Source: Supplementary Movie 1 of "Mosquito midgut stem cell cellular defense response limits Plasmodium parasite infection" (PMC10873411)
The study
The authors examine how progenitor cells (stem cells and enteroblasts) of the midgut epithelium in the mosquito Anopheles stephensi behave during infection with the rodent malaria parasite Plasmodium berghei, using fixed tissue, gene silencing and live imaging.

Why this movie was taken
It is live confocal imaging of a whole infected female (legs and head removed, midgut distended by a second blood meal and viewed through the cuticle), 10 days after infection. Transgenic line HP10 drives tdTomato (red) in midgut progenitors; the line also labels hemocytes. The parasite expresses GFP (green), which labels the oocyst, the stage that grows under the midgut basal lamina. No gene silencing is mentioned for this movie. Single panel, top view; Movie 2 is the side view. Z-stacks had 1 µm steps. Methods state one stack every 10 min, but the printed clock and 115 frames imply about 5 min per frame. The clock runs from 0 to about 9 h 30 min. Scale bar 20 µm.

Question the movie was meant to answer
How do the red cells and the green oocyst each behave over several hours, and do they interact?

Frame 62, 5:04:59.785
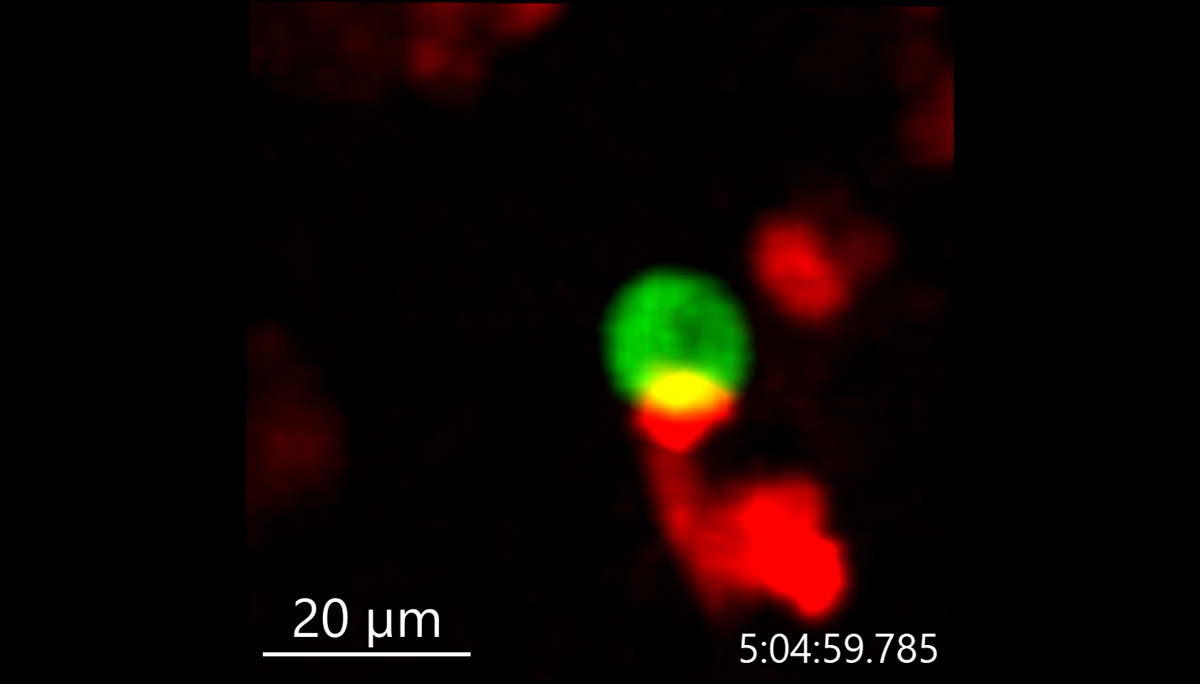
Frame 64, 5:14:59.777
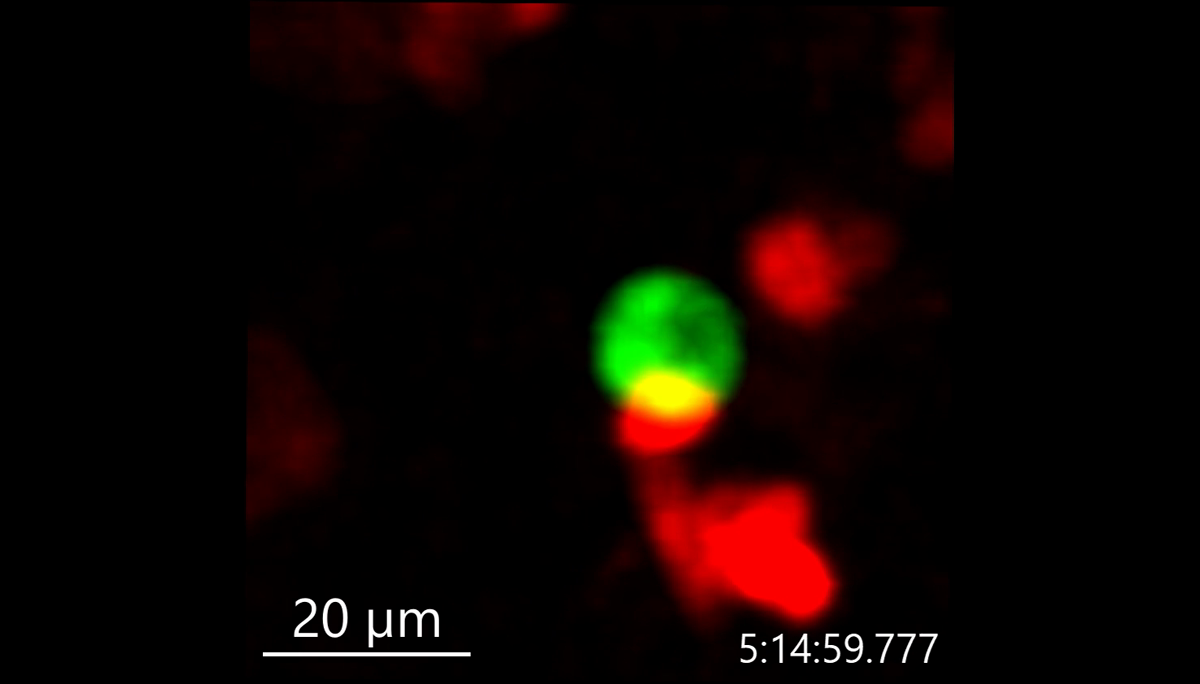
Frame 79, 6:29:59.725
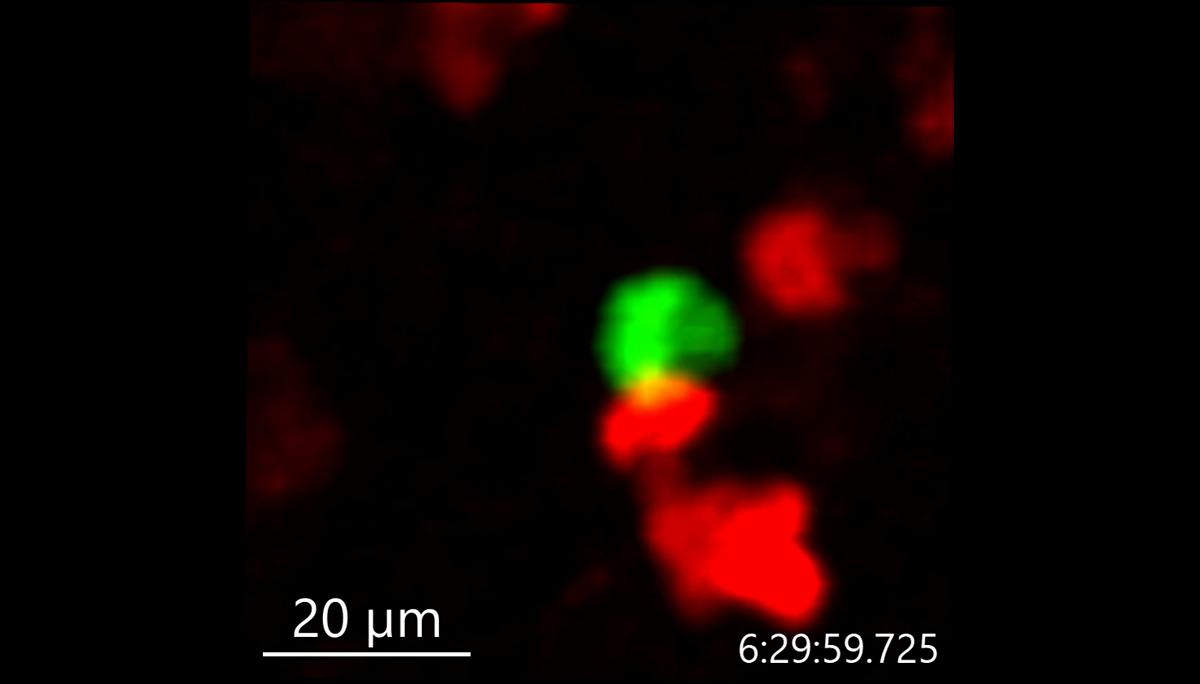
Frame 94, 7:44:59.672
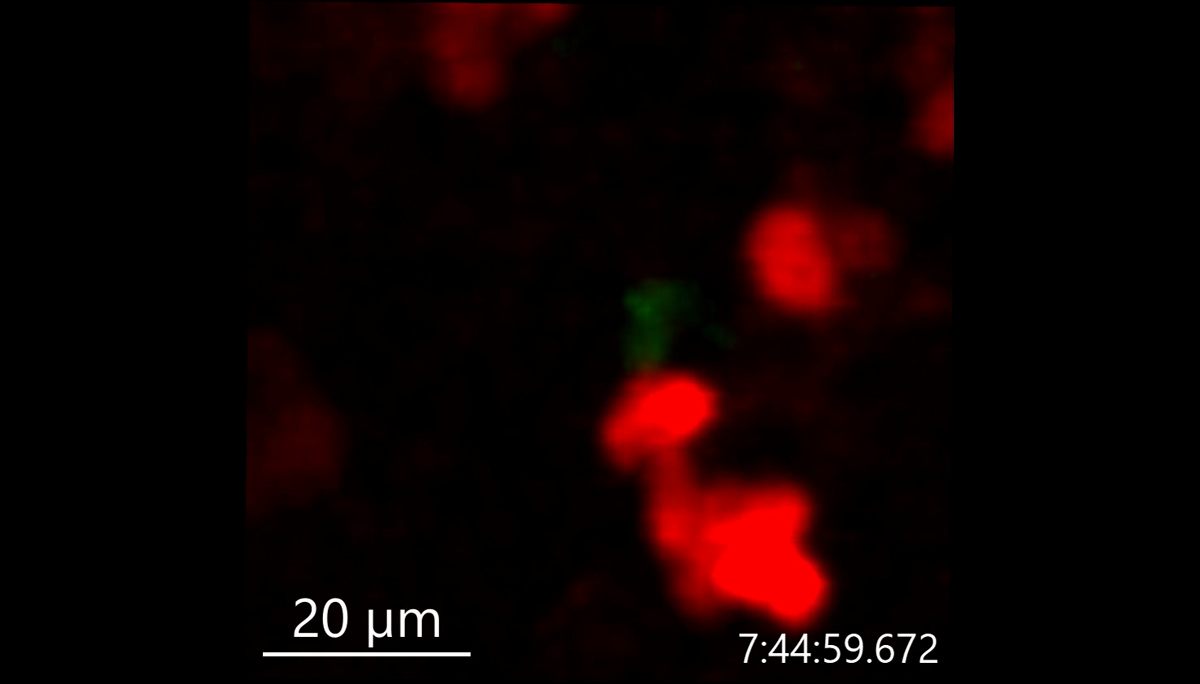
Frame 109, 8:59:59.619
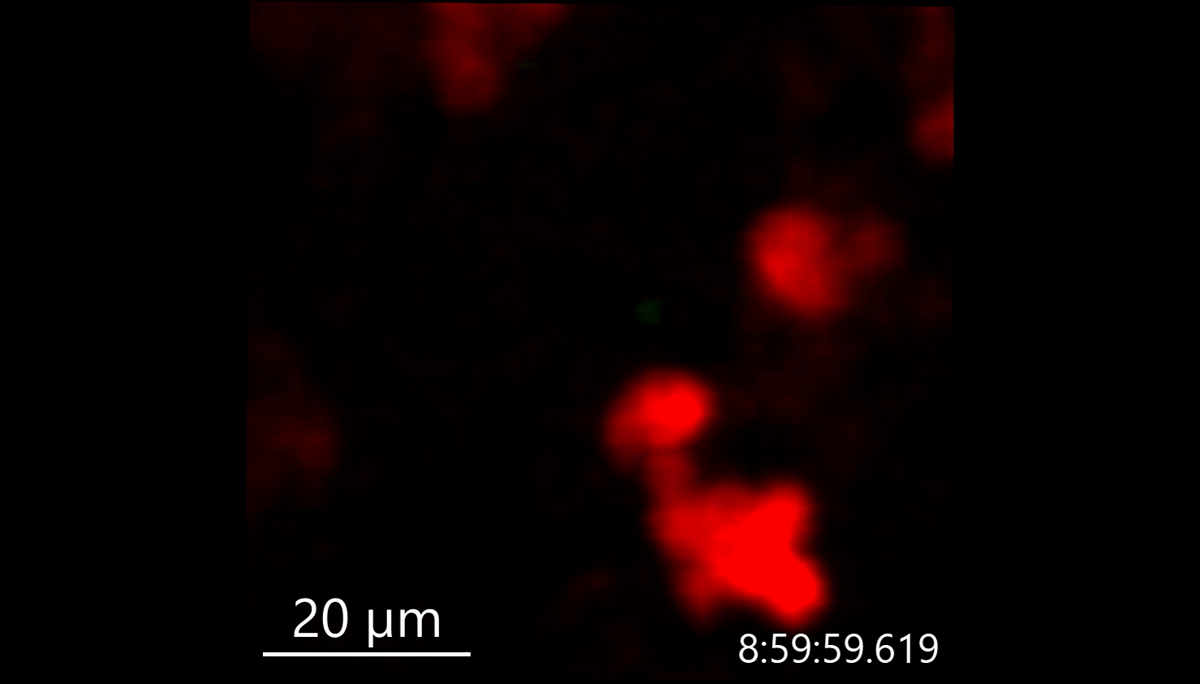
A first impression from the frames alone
After the sudden step, GFP declines slowly and almost exponentially, too slowly for a wide-open breach. Frames, as measured in the notes: relative to 6:30, GFP is about half at 25 min, a third at 40 min and under a tenth at 75 min, close to a single half-time of roughly 20-25 min. Established knowledge: soluble GFP diffuses across a cytoplasm of this size in seconds to about a minute. Inference: a fast local loss followed by a slow parasite-wide loss suggests two processes, for example a breach that partly reseals or a leaky capsule, followed by proteolysis, acidification or escape through small pores.

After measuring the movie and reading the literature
Dying malaria oocyst fades slowly after sudden dent
In one filmed malaria oocyst a corner suddenly went dark and the green protein in the rest then faded over about ninety minutes; three of three fading oocysts faded slowly and two of three changed shape suddenly first, but the exact decay curve depends on display settings and its cause was not tested.

What caused the fade was not tested: that needs raw stacks, a wall or membrane marker and a second reporter. What can be said concerns three fading oocysts.

In Movie 1 one corner goes dark between two frames, then the rest fades for about ninety minutes. The first reader's numbers reproduce: relative to 6:30, projected GFP is 0.49 at 25 min, 0.33 at 40 and 0.07 at 75, half-time 20-24 min. The field is still and a neighbouring oocyst stays bright meanwhile.

The curve's form is insecure. Movie 2 renders the same event from the side with a darker green display; there the signal halves faster, then faster still. Movie 1's log curve bends the same way, and adding back a modest black level lengthens the half-time to about 30 min. "Slow" holds in 3 of 3 oocysts; "20-25 min" holds in 1 of 3, in one rendering. If stacks were taken every 10 min, as Methods say, all times double.

Does a step then a slow fade mean two processes? Not from the summed signal: loss runs at one rate from the first dark frame and later accelerates, which argues against resealing. Spatially there are two events: the notch falls to 0.16 in two frames while the remainder stays near 1.0. A freely mixing cytoplasm draining through an open hole should not do that.

Movie 2 holds a second case. From about 8:10 the neighbour narrows from 16 to 10 µm at constant height, and then fades with a half-time near 100 min. An unclipped part of its core brightens by 21%. That suggests shrinkage, but full retention of GFP would predict about 50%, and its summed signal fell in step with its area, so conservation is not shown. Fig 4A shows it narrowed at 9 h, uncommented. The third oocyst, in Movies 3 and 4, has no sudden notch (0.0% of bright pixels, against 6.2% in the known case).

I favour retraction, or loss of one compartment, followed by slow loss across a restrictive barrier (0.45). Degradation or quenching in place remains open (0.3), since leaked GFP would lie under the display's black level. Imaging stress may have triggered both collapses.

The source paper reports GFP release and lysis, with no kinetics found. Abrupt and slow GFP loss are known death types in malaria liver stages, and oocyst capsules fold when cytoplasm shrinks. This is a new case of a known kind; the time course and the neighbour's collapse are what is left as new.

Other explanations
1. Proteolysis, acidification or quenching within a closed dead cell (0.3). For: no green outside (0.06-0.19 grey levels). Against/neutral: diluted GFP would fall under the black level, so not separable.
2. Breach that partly reseals (0.05). Against: target's loss is steady or accelerates. For: neighbour slows from about 32 to about 100 min, though this coincides with narrowing ending.
3. Display scaling sets the curve's precise form and half-time (0.8); the loss itself (under 0.05). Two renderings of one event differ; simulated black levels of 10-20% bend and shorten the curve likewise.
4. Optical change only: tilt, depth, shading (0.1). For: the target dimmed about two-fold (Movie 1) and four-fold (Movie 2) by f31-34 and recovered. Against: final loss to under 1%, seen in both views, red field unchanged.
5. Imaging stress as trigger (0.3; compatible with the main account). For: 2 of 2 oocysts in the 10-day field collapse within 2 h, after 6 h. Against: Movie 3/4 neighbours stay bright for 12 h.
6. Wide-open rupture (0.05): disfavoured by timescale, assuming soluble GFP.

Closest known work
Nearest: PMC10873411 (source, opened): the same event reported as GFP release and lysis. Left as new: the time course, its dependence on rendering, and the sudden collapse of the unmarked neighbour.
PMC4316770 (opened, review): P. berghei liver stages killed by CD8 T cells show abrupt GFP loss with weak signal spreading, slow loss over hours, or blebbing. Same: abrupt and slow GFP loss as death types. Different: liver stage, mouse; alternatives, not stages in one parasite.
PMC10721906 (opened): P. berghei capsule is flexible and folds when hyper-osmotic medium shrinks the cytoplasm; cites altered permeability in egress mutants. Different: capsule label, no killing, no cytosolic GFP kinetics found.
PMC7471008 (opened): earlier in vivo imaging method for ookinetes; no GFP-loss kinetics found.
PMC5540282, PMC8415482, PMC11324593: abstracts only, late oocyst immunity.

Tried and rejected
Bi-exponential and linear fits (not preferred). Drift or splice at the step. General bleaching. Transfer of green into the adjacent red cell or a halo: none above black level, a weak test. Sudden step in the Movie 3/4 oocyst: 0.0% of bright pixels, against 6.2% for the known case; the positive is small, so a lesser notch could be missed. Full GFP conservation on collapse: not supported (+21% seen, +50% expected). Searches for oocyst GFP-leak kinetics found none beyond the source.

